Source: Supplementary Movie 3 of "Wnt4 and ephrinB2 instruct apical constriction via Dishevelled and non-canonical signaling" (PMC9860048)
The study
The authors use Xenopus laevis embryos to ask what signals control apical constriction, the narrowing of the outer (apical) cell surface, in the neural plate during neural tube closure. One protein studied is ephrinB2, a transmembrane ligand.

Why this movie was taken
To view actin live when ephrinB2 is altered. Green is GFP-UtrCH (labelled GFP-Utroph), which binds F-actin. Morpholinos (MO, which knock down a gene product), RNAs and GFP-UtrCH RNA were injected into the D1.1 blastomere at the 16-cell stage; the top-left drawing shows the injection and the imaged area. Left: control MO (top), ephrinB2 MO (bottom). Right: ephrinB2 MO plus wild-type ephrinB2 (top), ephrinB2 MO plus ephrinB2-Δ4, a C-terminal deletion mutant (middle), and non-neural ectoderm (bottom; red asterisk, from the V1.1 blastomere). In each pair, the left image magnifies the dashed red box. Single confocal plane near the apical side, stage 14 to 15, one frame per 15 s, under 10 min. Scale bars 50 µm. No clock is printed; the file also contains repeated frames.

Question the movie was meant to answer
How does F-actin near the apical surface behave over time in each condition, and does it differ between them?

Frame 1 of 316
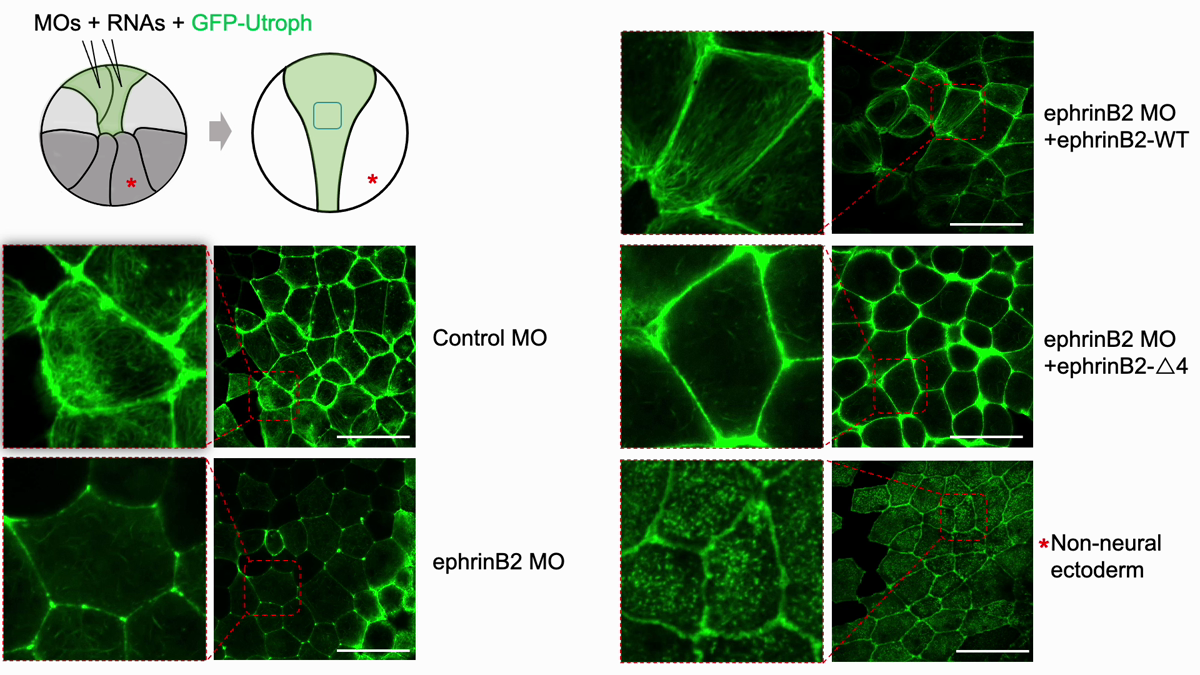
These are superficial neural plate cells of a Xenopus embryo, an epithelium that bends into a tube partly because its cells shrink their outer surfaces. In such cells, actin and myosin II work in two apical pools: a junctional belt that can tighten like a purse string, and a medioapical meshwork across the cell top. Pulsed medial contractions have been described in frog neural plates, and area changes there follow medial actin more closely than junctional actin [PMC9010020]. The experiment asks whether ephrinB2, a ligand that can also signal into its own cell through its cytoplasmic tail, is needed to build or drive these pools.

Already at the start the conditions differ. Control cells hold thick junctional F-actin, strongest at vertices, and the magnified cell carries a dense, uneven medioapical web. EphrinB2-depleted cells have thin, beaded junctions and only sparse, faint filaments, as if little tension-bearing network had assembled. The magnified depleted apex is larger than the magnified control one (about 480 against 350 µm²), but cells across the two fields overlap widely in size, so this is not yet evidence of failed constriction. Wild-type ephrinB2 restores long medial filaments running between junctions, whereas Δ4 cells keep robust junctional actin but nearly empty centres, which suggests that the C-terminus matters chiefly for the medial pool. Non-neural ectoderm instead shows punctate apical actin, probably microvilli or small protrusions. UtrCH dose varies with injection, so distribution is safer evidence than brightness, and one frame cannot show contraction.

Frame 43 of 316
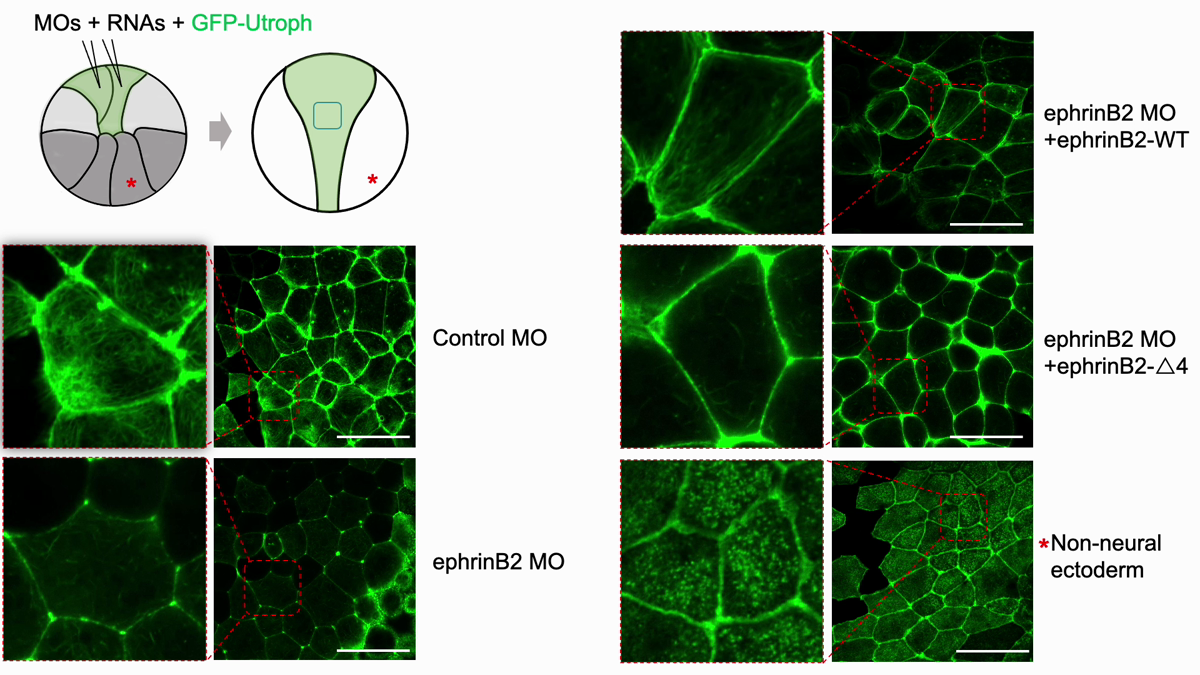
The medial actin networks remodel over this short interval, but no neural plate cell clearly narrows its apex. In the magnified control cell, the mesh changes texture while staying dense and keeping its concentration near one side. Filaments are probably turning over and sliding within a maintained network, and any contraction so far is too small or too balanced by neighbours to draw in the junctions.

The ephrinB2-depleted cell keeps its broad outline, thin beaded junctions and a few faint filaments. The Δ4 cell likewise holds its shape, with only short, changing filaments in its centre, so its strong junctional belt alone is not visibly shrinking the apex. In the wild-type rescue, long filaments still span the cell but look fewer and fainter. The signal fades in several conditions, so bleaching or a focus shift could explain this.

Non-neural ectoderm is also dynamic: its apical puncta rearrange, and a kinked junction straightens as the cells shift, without obvious constriction. Actin movement alone therefore does not mean apical narrowing.

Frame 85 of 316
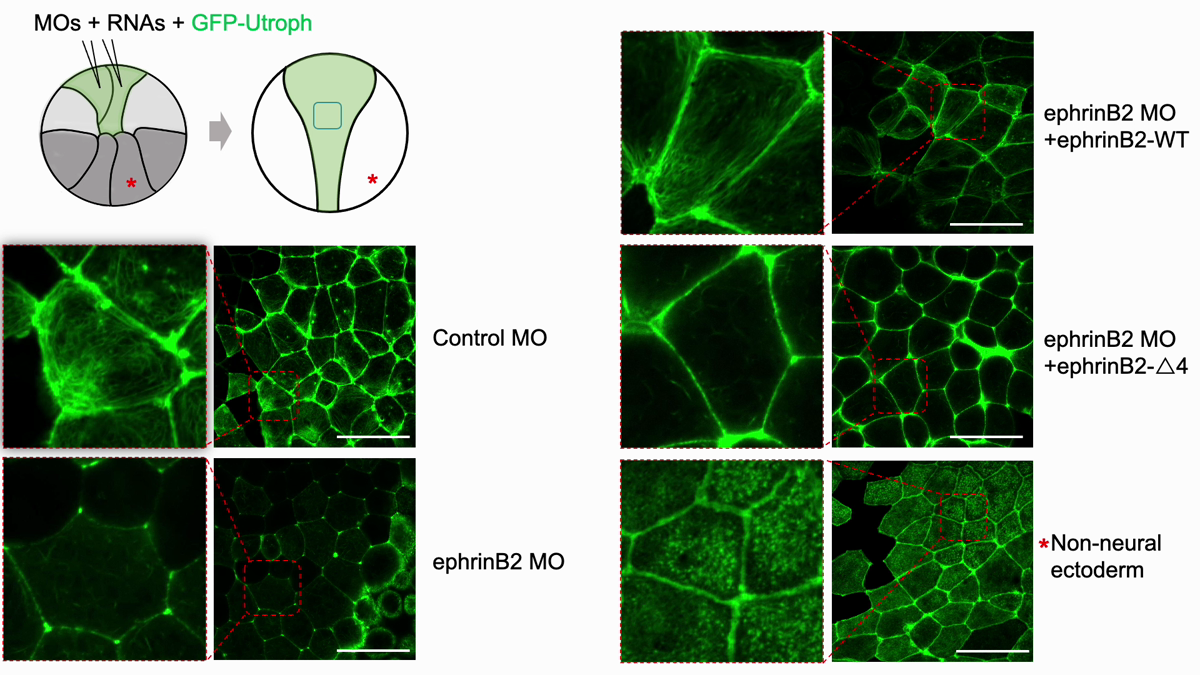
The wild-type rescue cell re-exposes its medial actin without narrowing its apex. Its long filaments fade steadily for most of this interval, to less than half their starting signal, then return over two images 15 s apart, running between opposite junctions and converging near one vertex. Because they return, bleaching cannot explain the fading. Most cell tops in the field brighten together while every junction stays in place, so the plane has most likely been brought back toward the apical cortex. A contraction pulse or a burst of assembly would be local and out of step between neighbours.

The control mesh keeps reorganising, with distinct fibres gathering toward one corner. That would suit filaments sliding under myosin-driven tension, although myosin is not labelled and the junctions are not drawn in.

The ephrinB2-depleted cell stays broad, with medial actin as faint as before or slightly fainter. The Δ4 cell again shows only short-lived, faint filaments inside a stable belt, strengthening the view that its deficit is mainly medial. Non-neural cells rearrange puncta and shift slightly without assembling long filaments, so their apical actin remains organised differently from control neural cells.

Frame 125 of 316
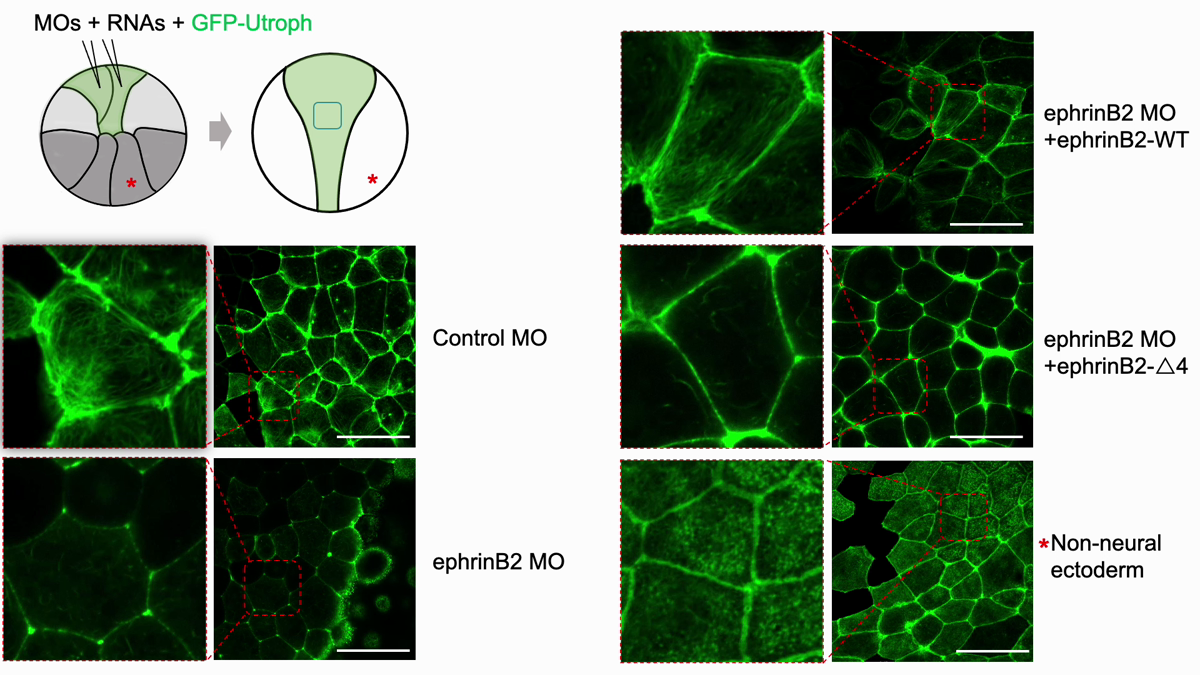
The control cell redistributes medial F-actin without shrinking its apex. Filaments packed into one corner become prominent as curved bundles along the adjoining side, while the vertices barely move. The network is probably being sheared and rebuilt under balanced tension, although its overall signal falls gently, so some of the change may come from the plane drifting off the cortex, and UtrCH cannot show myosin activity or force.

The ephrinB2-depleted cell stays broad, with only sparse, faint filaments. At the edge of that field, cells cut as closed rings change in size and separate from their neighbours in this plane. They are probably domed or rounded cells crossing the focal plane; weak cortical tension could favour bulging, but tissue tilt or drift could look the same.

In the wild-type rescue, the medial fibres first become clearer still, completing their return to the plane, and then ease back only slightly. A pair of neighbouring cells meanwhile round off and part from the cells around them, as domes would when cut nearer their tops. Δ4 cells form a few short, curved filaments but no spanning network. Non-neural cells shift together, keeping their punctate actin.

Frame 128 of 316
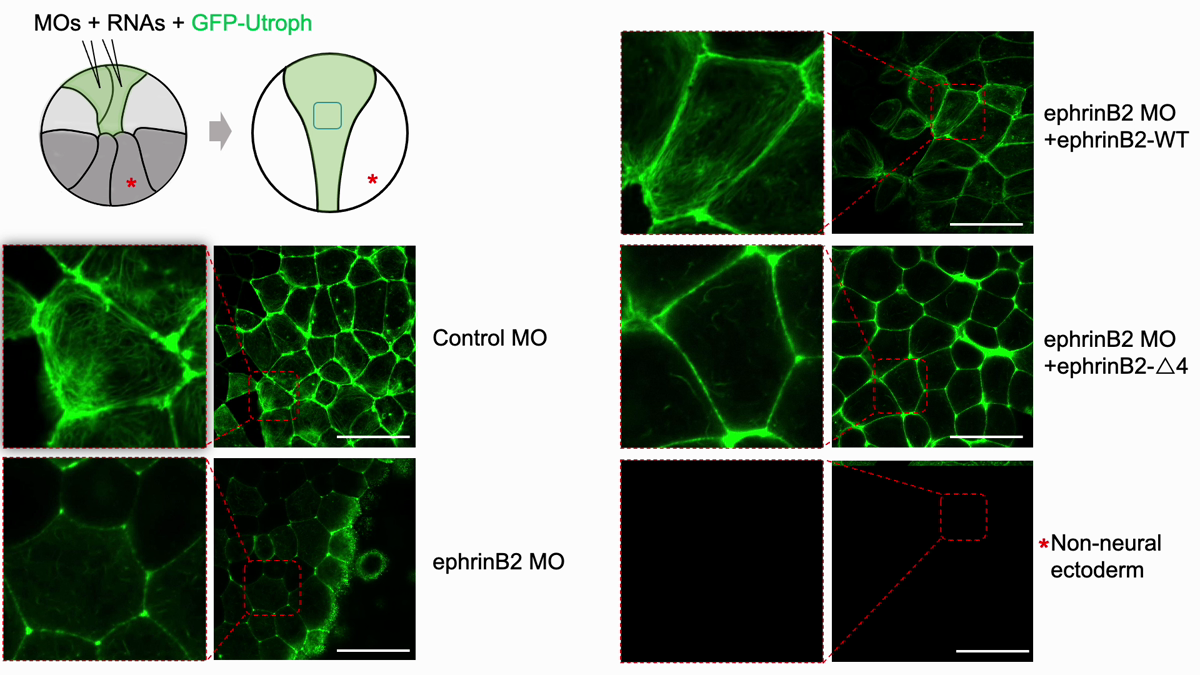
The neural cells do almost nothing new over these few frames, which contain a single new image per condition, about 15 s after the last. Control cells keep their curved medial bundles and the Δ4 cell keeps its strong belt with a few short, shifting filaments, while neither apex narrows. The wild-type rescue cell likewise retains its spanning fibres and its outline.

The non-neural ectoderm did not lose its actin: junctions and puncta vanish together from every cell in one frame, leaving only a thin strip of tissue cut off straight at one border. The image was displaced, probably at the end of that recording. Its cells kept their punctate apices and intact junctions until then, with no constriction.

In the ephrinB2-depleted field, the isolated ring at the tissue edge is now smaller and the rounded profiles beside it are gone, while neighbouring junctions look slightly brighter. Such a quick, shared change fits domed cells slipping below the focal plane, so that each is cut nearer its top, better than cells shrinking, and the magnified cell remains broad with little medial actin.

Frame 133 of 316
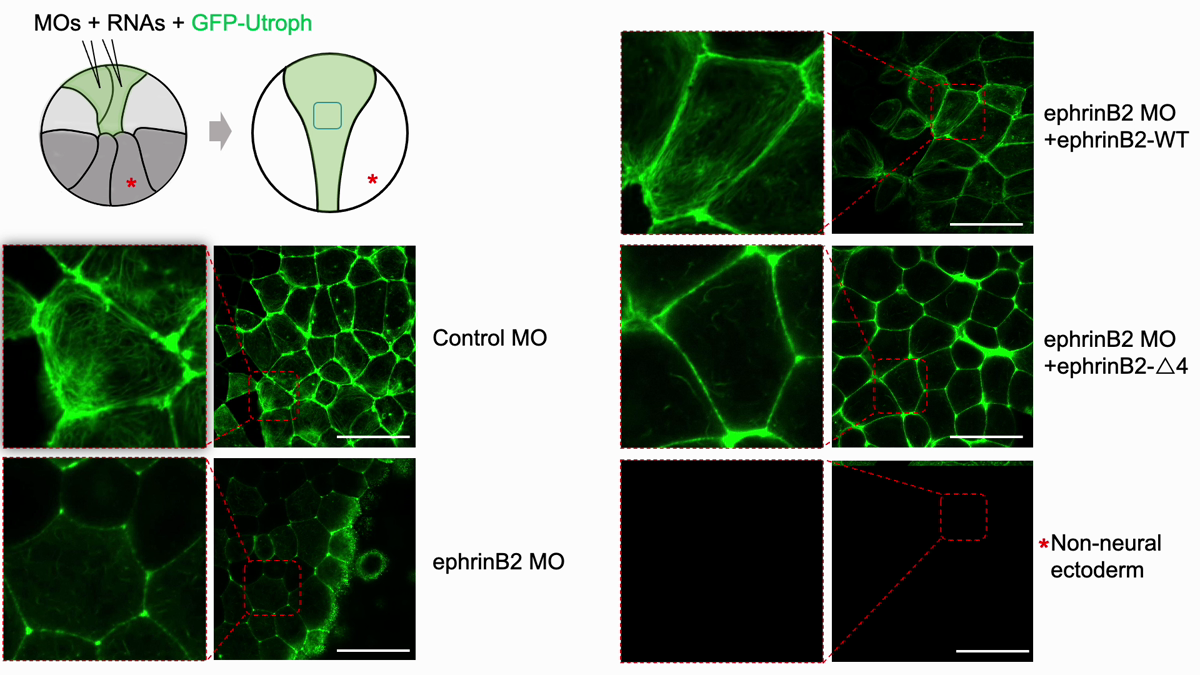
The neural cells show no measurable change over this interval. Control cells keep the same curved medial bundles beside a dense corner, the wild-type rescue cell keeps its faint fibres spanning between junctions, and the Δ4 cell keeps the same short filaments inside its strong belt. The ephrinB2-depleted cell remains broad with a nearly empty centre, and the ring at its tissue edge does not shrink further.

Even fine filaments hold their places, whereas earlier they rearranged in every neural condition. These are therefore probably repeated frames, and the stillness should not be read as actin having stabilised or contraction having stalled. What persists is the contrast between conditions: a strong junctional belt with little medial network in Δ4 cells, against medial fibres with wild-type ephrinB2. The non-neural panel is still blank, so it offers no comparison here.

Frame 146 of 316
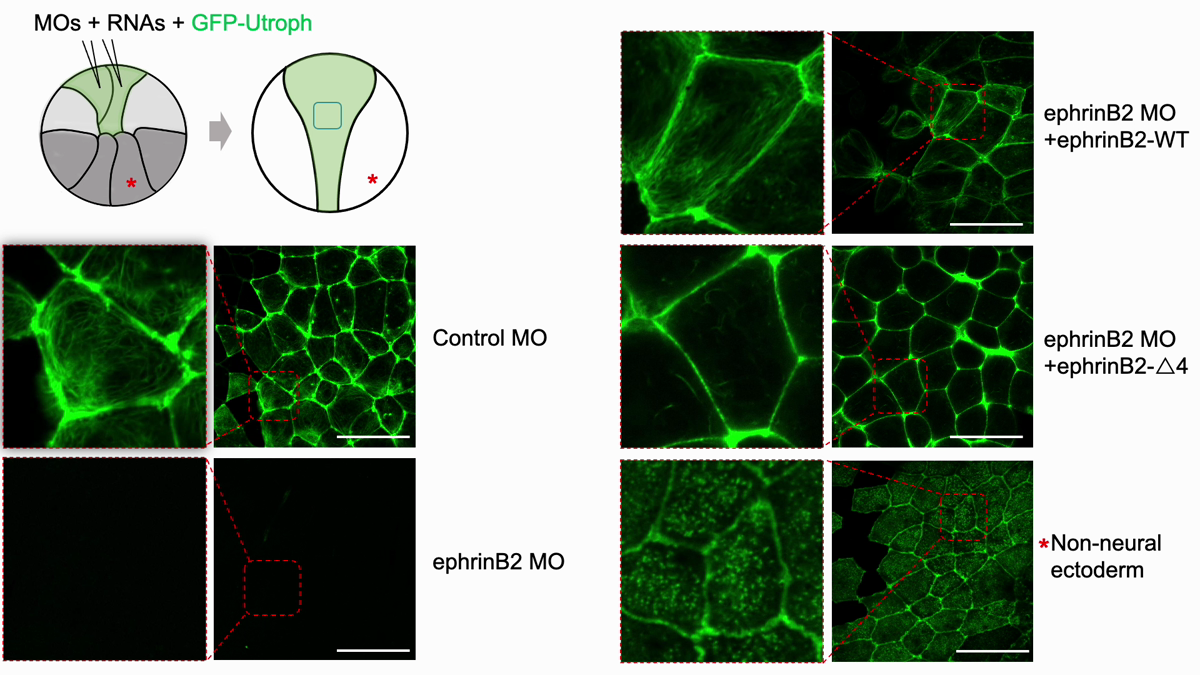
The ephrinB2-depleted cells leave the focal plane within three images, about 45 s, and in doing so reveal surface actin that the earlier plane missed. The tissue edge sweeps inward across them, their tops light up as the plane grazes the cortex, dense puncta appear with little sign of spanning fibres, and then the whole field goes dark except for a few faint streaks. That order fits domed cells sinking or tilting below the optical section, not constriction or actin assembly. I should therefore soften earlier notes: the earlier plane caught the faint, short medial filaments of these cells but not all of their surface actin. The puncta, probably microvilli, resemble those of non-neural ectoderm, so what depleted cells may lack is an organised fibre network rather than apical actin itself.

The non-neural cells return in one step with the coarse puncta and kinked junctions of their opening view, so that clip has restarted and their actin was never lost. Control fibres rearrange modestly along one side, the wild-type rescue keeps spanning fibres, and the Δ4 centre stays sparse. None of these magnified apices visibly narrows.

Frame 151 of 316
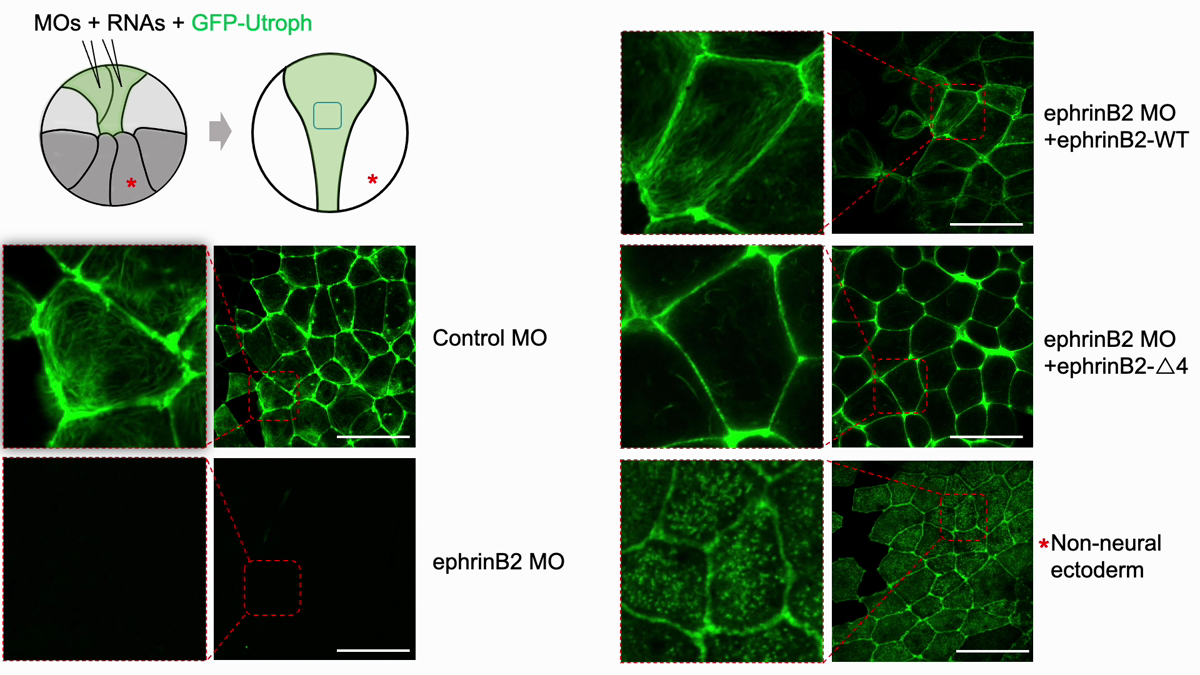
Only the non-neural ectoderm visibly changes here. Its apical puncta shift and re-pattern within each cell while the junctions keep almost the same outline. These puncta are probably microvilli or similar small protrusions, whose actin cores can assemble and disassemble within minutes in other epithelia. They do not coalesce into fibres or pull on the junctions, so this surface is busy without showing signs of constriction. The clip has only just restarted, so this is the same turnover seen near the movie's start rather than new activity.

The control, wild-type rescue and Δ4 cells keep even their finest filaments in place. Because these filaments rearranged earlier, the clips are probably held on one frame, and the contrast with the moving ectoderm is not evidence that neural actin turns over more slowly. The ephrinB2-depleted field stays dark apart from faint streaks, which fits tissue out of the focal plane, and says nothing about its actin.

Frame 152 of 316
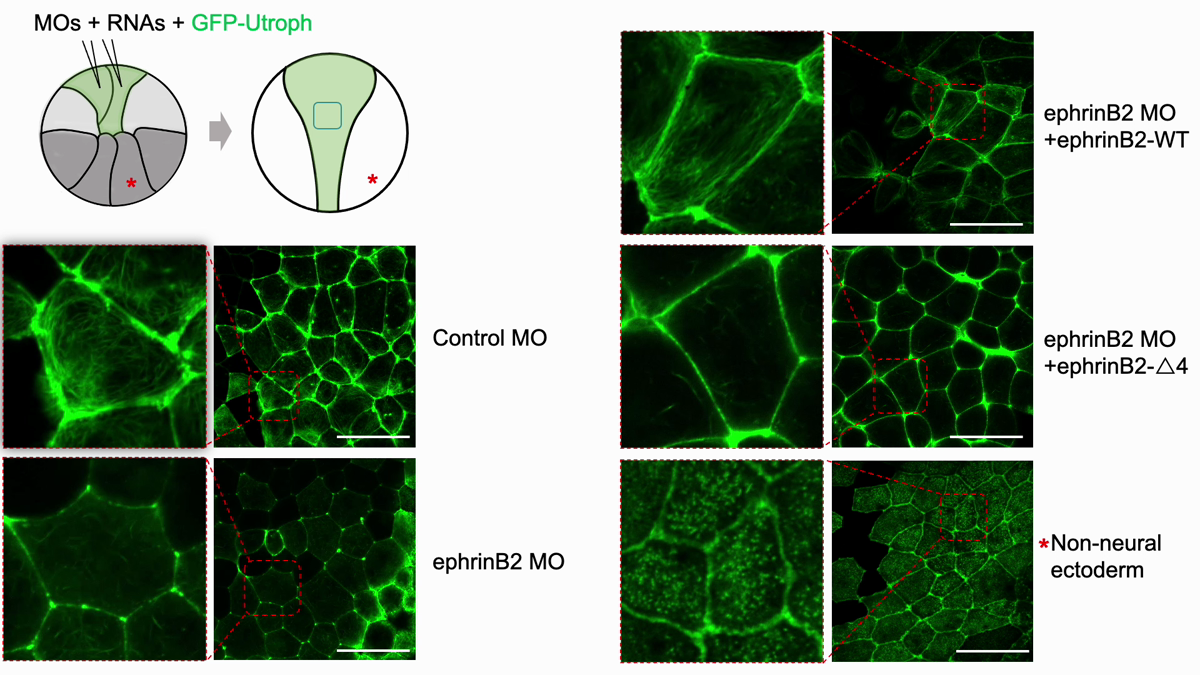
The ephrinB2-depleted cells have not recovered their actin. The whole epithelium returns in a single step, with broad apices, thin beaded junctions and the small ring-shaped cell profile seen before, so the clip has almost certainly restarted. The dark field was therefore the end of that recording, after the tissue had left the focal plane, and the cells neither died nor lost their F-actin.

At this restart the magnified cell shows a few short, faint filaments across its top, so the plane does catch some medial actin. That makes a sparse fibre network more credible than my frame 146 caution implied, although depth still matters. At the edge of the field, smaller cells carry much stronger cortical signal; they may be cut closer to their apical surface, hold more UtrCH, or be less depleted.

Control, rescue, Δ4 and non-neural cells show no clear change, and no apex narrows.

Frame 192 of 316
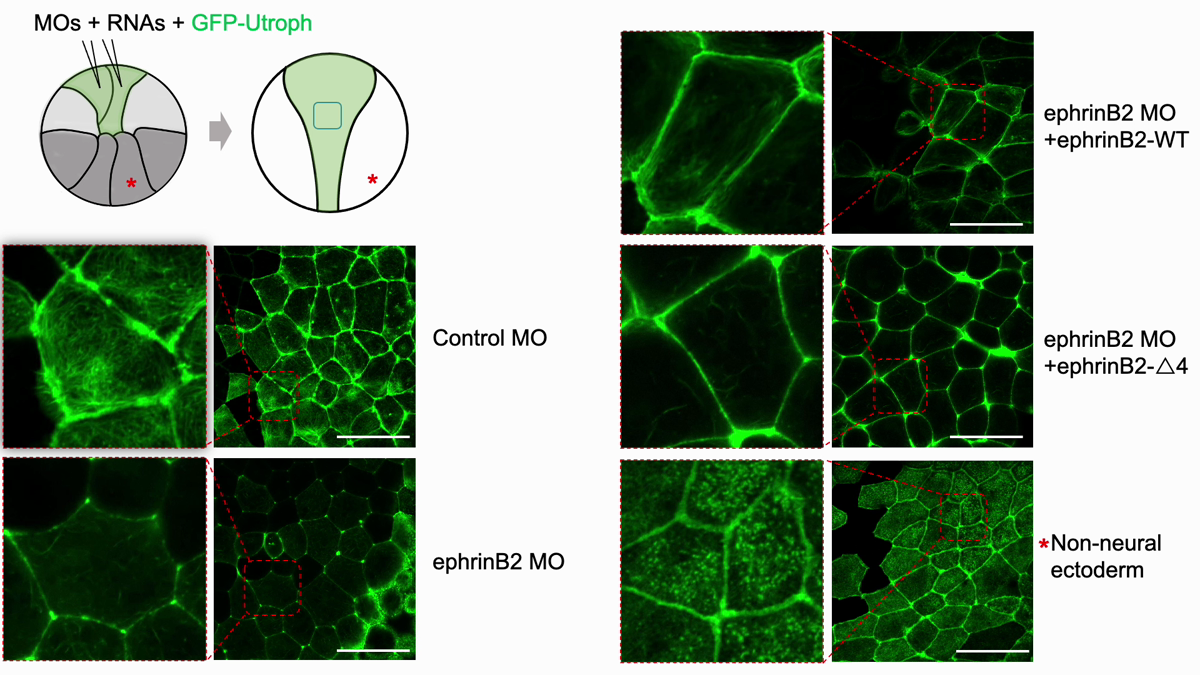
The control cells regain a dense medioapical mesh, but probably did not assemble it here. Their curved bundles shift only gradually at first; then, between two images 15 s apart, a fine web fills the magnified cell and nearly all its neighbours together, while the junctions stay exactly in place. Medial signal jumps by about 40%, back to its level at the start of the movie, yet the mesh pattern and junction details differ from the opening view, so this is the same recording continuing. A shared, instantaneous change of this kind fits the plane being returned to the apical cortex. The earlier passage from dense mesh to curved bundles may therefore also have been partly a slow focus drift, and the bundles may lie slightly deeper than the mesh. Neither state is accompanied by apical narrowing.

The wild-type rescue cell's spanning fibres fade slowly for a second time, with the outline unchanged, as they did before they were re-exposed earlier. The Δ4 centre stays sparse. In non-neural ectoderm a kinked junction straightens as punctate cells shift, and ephrinB2-depleted cells show faint, changing filaments inside broad outlines; both clips have restarted, so these are replays, not independent evidence. The difference remains in medial network organisation, not in any visible constriction.

